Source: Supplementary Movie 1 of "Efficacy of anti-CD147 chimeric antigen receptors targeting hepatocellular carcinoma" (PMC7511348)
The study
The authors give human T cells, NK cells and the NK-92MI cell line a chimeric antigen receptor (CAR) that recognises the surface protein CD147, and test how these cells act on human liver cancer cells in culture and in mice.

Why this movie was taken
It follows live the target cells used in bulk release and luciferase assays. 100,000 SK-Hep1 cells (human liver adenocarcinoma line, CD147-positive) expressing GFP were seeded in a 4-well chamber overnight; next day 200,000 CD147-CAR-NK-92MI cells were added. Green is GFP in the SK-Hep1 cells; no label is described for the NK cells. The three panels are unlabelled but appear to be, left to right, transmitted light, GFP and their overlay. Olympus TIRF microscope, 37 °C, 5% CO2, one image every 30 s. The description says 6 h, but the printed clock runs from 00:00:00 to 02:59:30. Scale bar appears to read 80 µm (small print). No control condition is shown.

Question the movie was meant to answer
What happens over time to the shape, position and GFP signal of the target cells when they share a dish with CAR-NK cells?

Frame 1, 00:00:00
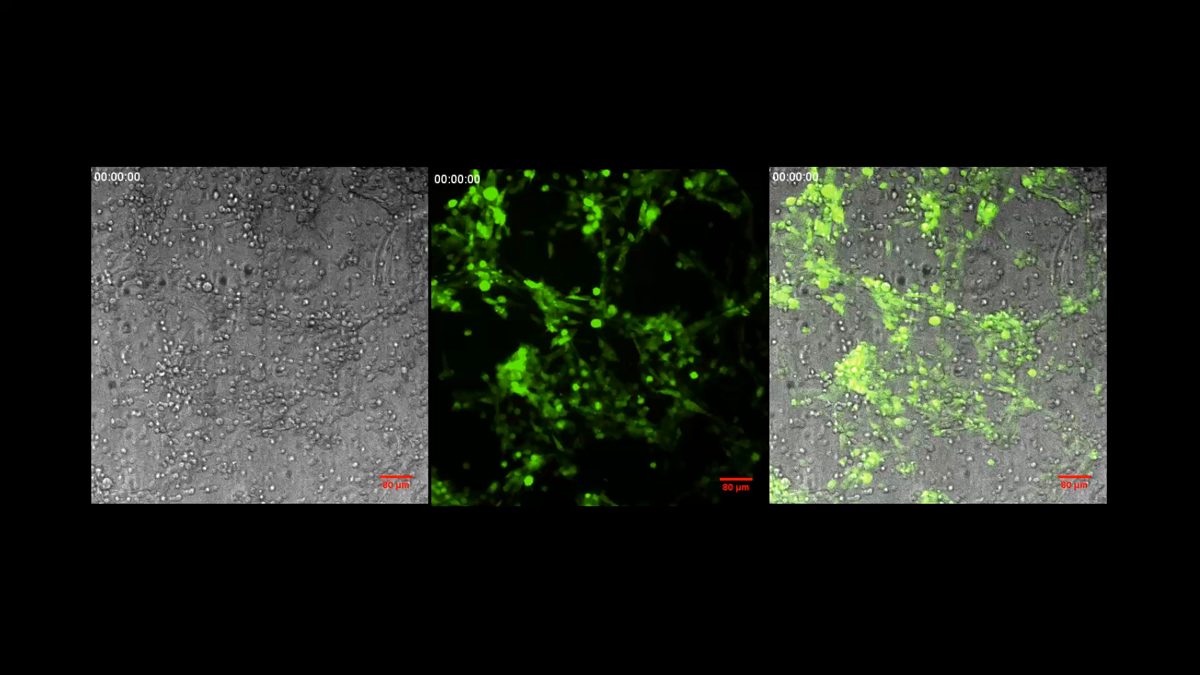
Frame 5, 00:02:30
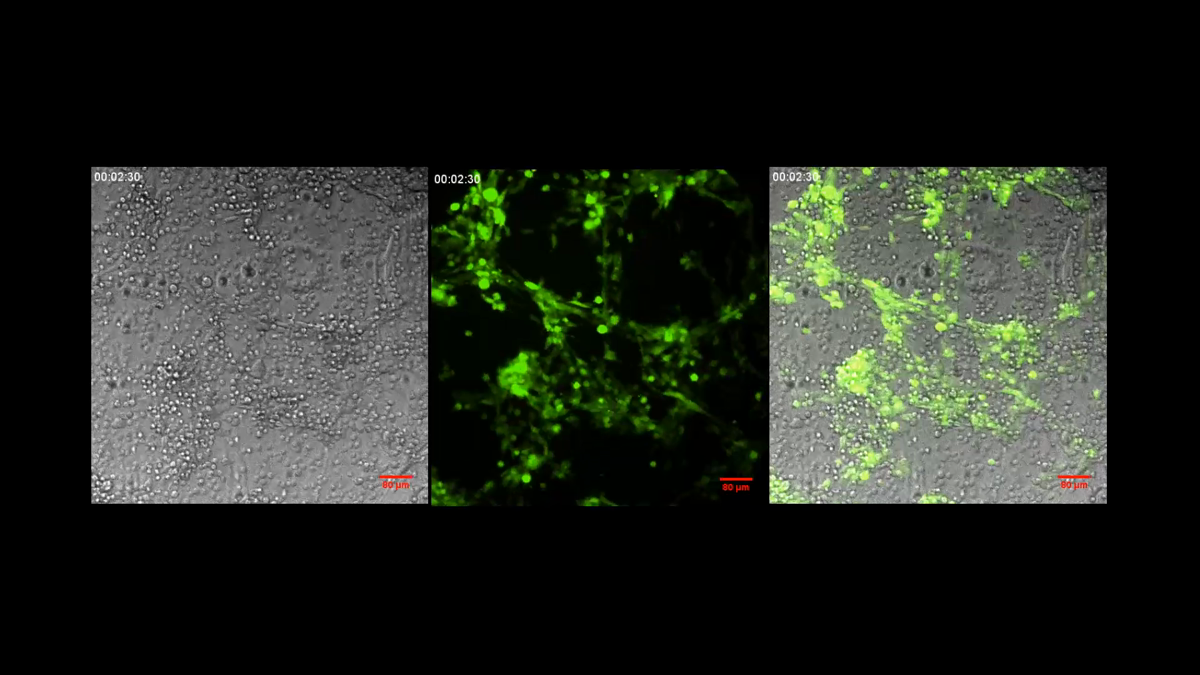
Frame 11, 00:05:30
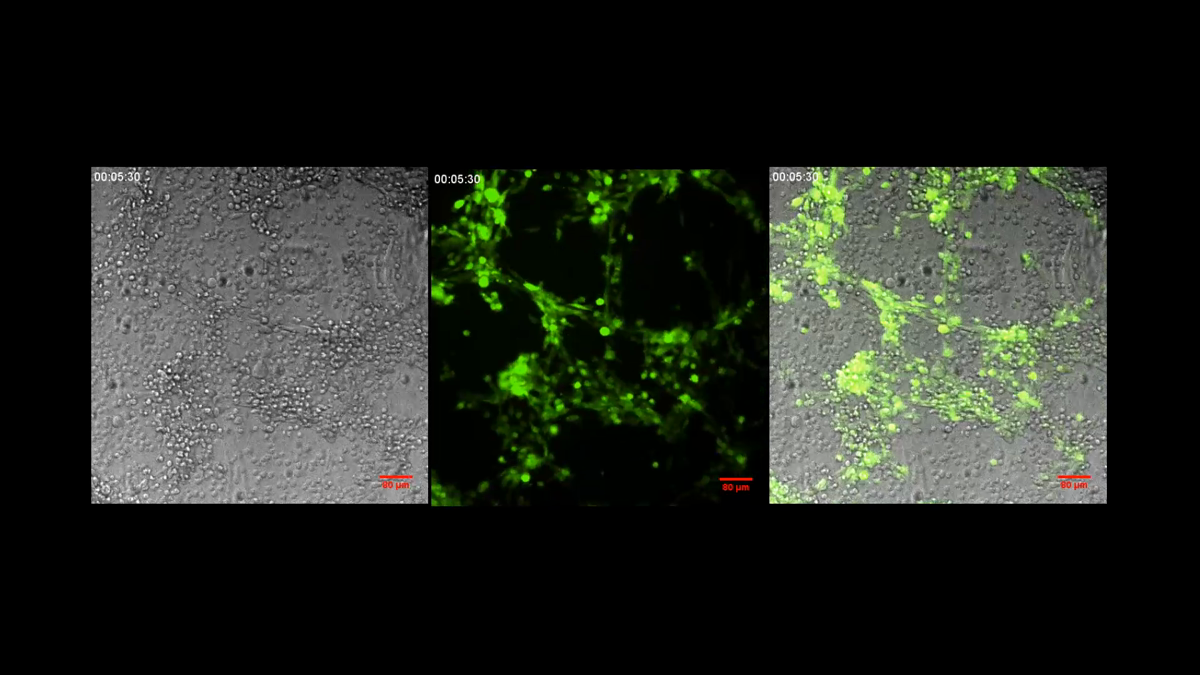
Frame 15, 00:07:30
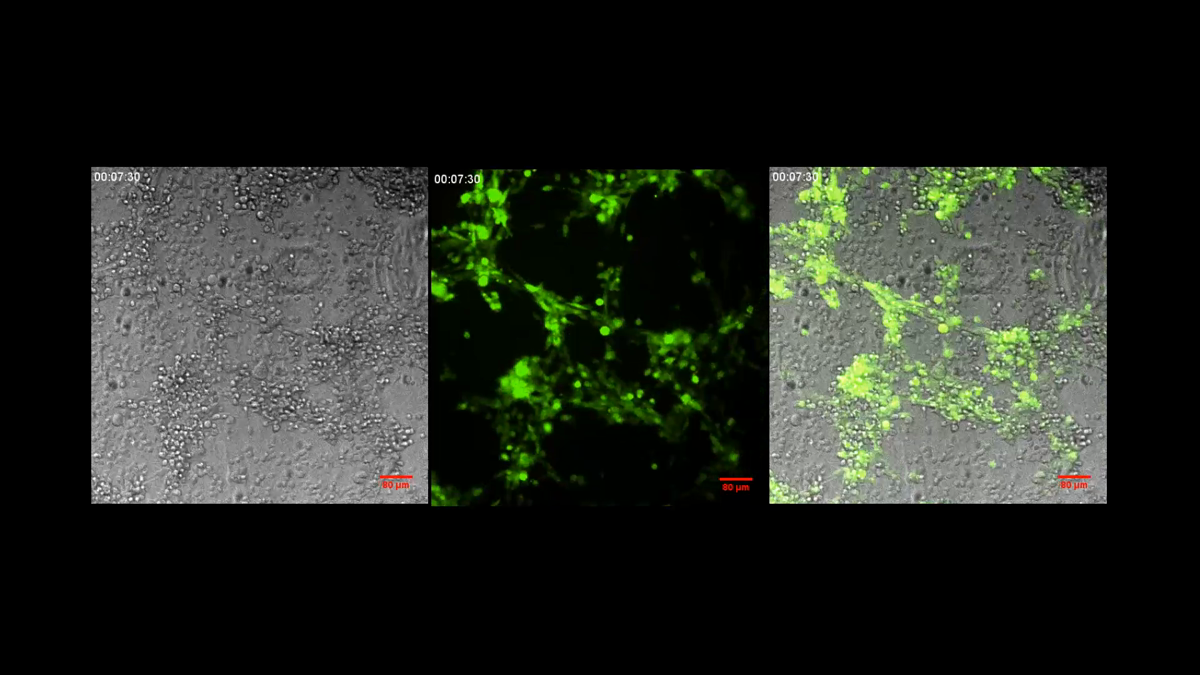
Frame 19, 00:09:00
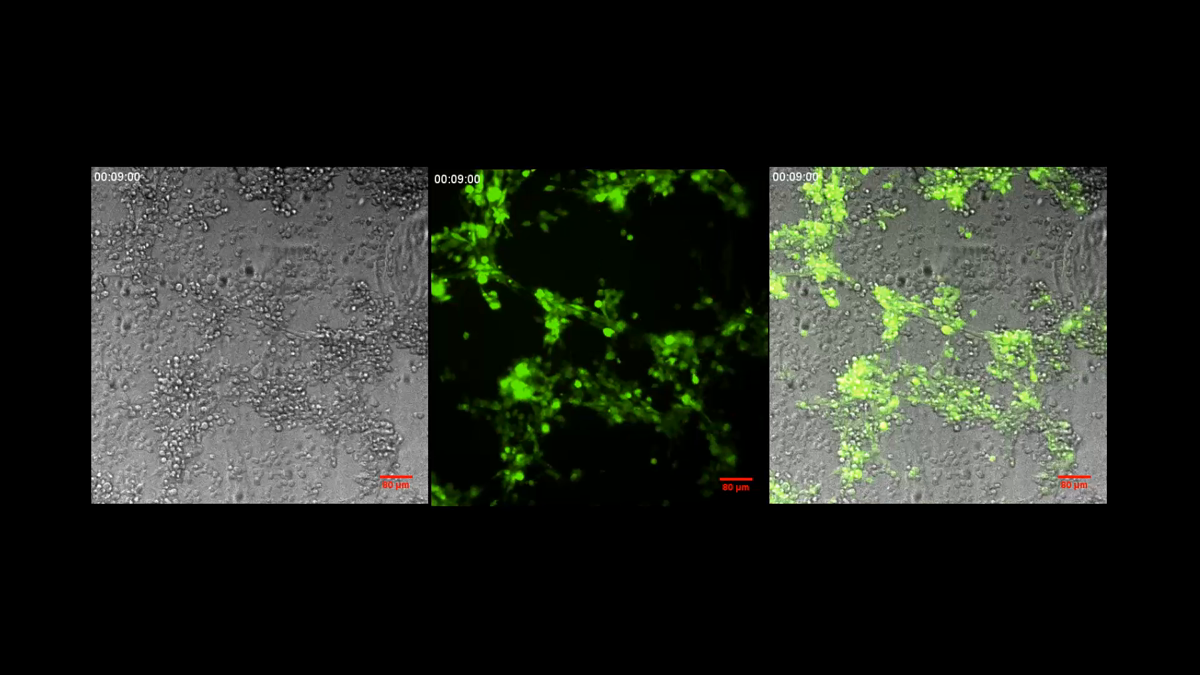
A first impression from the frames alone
Tumour network loses its spread anchorage within about 15 min, long before clear GFP leakage. The frames show several bridges failing between about 00:00:30 and 00:13:30. Spread cells gather into rounded clumps that still hold GFP, while the first clear single-cell GFP loss starts only at about 01:02:30. CD147 is known to support integrin signalling, and NK-92 cells without this CAR can also make tumour cells lose adhesion. One inference is a rapid anti-adhesive effect, separate from lytic killing, caused by CAR-CD147 ligation, natural NK contact or secreted factors. Handling, medium addition or overnight under-attachment could give the same sequence, and the time between NK addition and 00:00:00 is not stated. If NK-driven, release and luciferase assays would miss this early phase.

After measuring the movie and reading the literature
Tumour cell net collapses before most leakage
In one filmed field of liver cancer cells with engineered killer cells, five of seven tested links of a stretched tumour-cell net broke within about 14 minutes and the cells gathered into clumps, before most of the green haze between clumps appeared; without a control film, the cause is unknown.

What could not be tested comes first. The paper has one movie, one field, no control arm, no death dye and no adhesion label. The cause of the collapse, and whether it precedes death, are therefore open.

What is seen: at the first frame the liver cancer cells form an open net, with unlabelled round cells lying over the gaps. Five of seven tested links then break between 5.5 and 13.5 min and do not reform by f103, while a within-clump control stays joined. The vertical upper bridge is freed at its top near 7.5-8 min and recoils into the central strand. Two links go against a complete collapse: the mound-to-centre link thickens and parts only at 40-51 min, and the centre-to-right link breaks and rejoins. Outline per area has made 90% of its fall by 13.9 min, yet total area is only about two-thirds of the way down at 15.5 min and takes 28 min. So the main rupture takes about 14 min and the compaction about twice that.

The stage moved by no more than one pixel. More net blocks than off-net blocks moved over 2 px (135 of 522 v 84 of 781), though not in every interval, and off-net matching is weak.

GFP held in the cells is about the same at 15.5 min as at the start (261.4 v 263.6) and 29% lower at the end. Haze in the largest cell-free area had made 4% of its rise by 31.5 min, but three of six areas had made 11-21%, and two small ones fell at first. Compression steps and stray light blur these values. Most haze follows the rupture; a small early leak is not excluded. The first reader's single-cell loss at 62 min was not re-measured.

My inference is that a weakly anchored net under tension lost footholds and condensed. Partial loss of adhesion alone rounds HeLa cells over about 15 min through ROCK-driven contraction, so this time course needs neither CD147 nor killing. Shrinkage is already under way at the first interval and the delay since NK addition is unstated. CD147 supports adhesions in hepatoma cells, but that was shown by gene deletion.

The paper uses the movie as evidence of killing; the passages read, and Figs 1 and 2, do not describe retraction. Supplementary Fig. 8 images could not be opened.

Verdict: a real early rupture in one field, with an untested anti-adhesive explanation. The deciding experiment is filming from before addition, with medium-only, parental NK and CD147-knockout arms and a death dye.

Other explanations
1. Handling or poor overnight attachment, 47%. For: gaps and rounded cells already at f1; area falling in the first interval; whole field involved. Against: 37 C and 5% CO2 stated; nothing in the movie excludes it. Needs a medium-only arm: not available.
2. Early lethal hit (perforin or caspase) rounding cells before GFP escapes, part of the NK-driven 50%. For: CAR cells degranulate strongly and kill within 4-6 h (Figs 1, 2); three of six haze areas had already risen a little by 15.5 min. Against: held GFP about unchanged at 15.5 min. Needs a death dye: not available.
3. CAR-CD147 ligation weakening integrin anchorage, 12%. For: CD147 loss reduces vinculin adhesions in other hepatoma cells (PMC4102505). Against: that is gene deletion, not minutes of ligation; no knockout or parental NK film.
4. Extracellular granzyme B cutting matrix, 5%. Known activity (PMC7686573); speed untested.
5. Imaging artefact, 3%. Against: stage shift <=1 px, clumping in both channels. It does affect fine GFP and haze values.

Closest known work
Nearest: PMC10165398 (passages opened): partial loss of adhesion triggers ROCK-dependent rounding over about 15 min in viable HeLa cells. Same: time scale, shape change without immediate death. Differs: enzyme treatment, single cells, no NK cells. Left as new: only the timed description of a joined net breaking at 5 of 7 links in one NK co-culture.
PMC9647090 (opened): NK-92 and T cells kill round, unattached tumour cells better than spread ones. Differs: adhesion set by coating, not lost during contact.
PMC4102505 (opened): CD147 supports vinculin adhesions and spreading in hepatoma cells. Differs: knockout, not acute ligation.
PMC7686573 (opened; review): granzyme B cleaves matrix and can cause detachment-related death. Differs: no minute-scale collapse.
PMC5562680 (opened): NK-92MI and MCF7; says co-cultures tend to gather into large 3D structures; first lysis after hours. Differs: microwells, 5-min interval, no adhesion readout.
PMC11898473 (opened): CAR NK-92; passages found did not describe retraction.
PMC2760576 (search result only): CD147 interacts with integrin in hepatoma cells.

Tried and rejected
Stage drift: rejected (<=1 px).
NK recruitment or contact as trigger: blob density on v off GFP 15.0 v 16.0 per 1,000 px at f1, 18.9 v 14.9 at f32; unlabelled NK and rounded targets cannot be told apart, so not a valid test.
Off-net cells as a still reference: only partly supported; transmitted-light correlation in cell-free areas between the frame pairs was just 0.32-0.48, and 84 of 781 blocks moved >2 px.
Fixed-threshold connectivity: gave different answers with threshold and dated the mound link's break to 14-15 min; replaced by the bottleneck test, which shows that link lasting past 40 min.
Flat haze until 37 min: withdrawn; true of 1 of 6 areas only.
Bleaching control from a lone bright cell: tracker unreliable.
NK-92 without this CAR causing tumour-cell adhesion loss: not found in my searches.

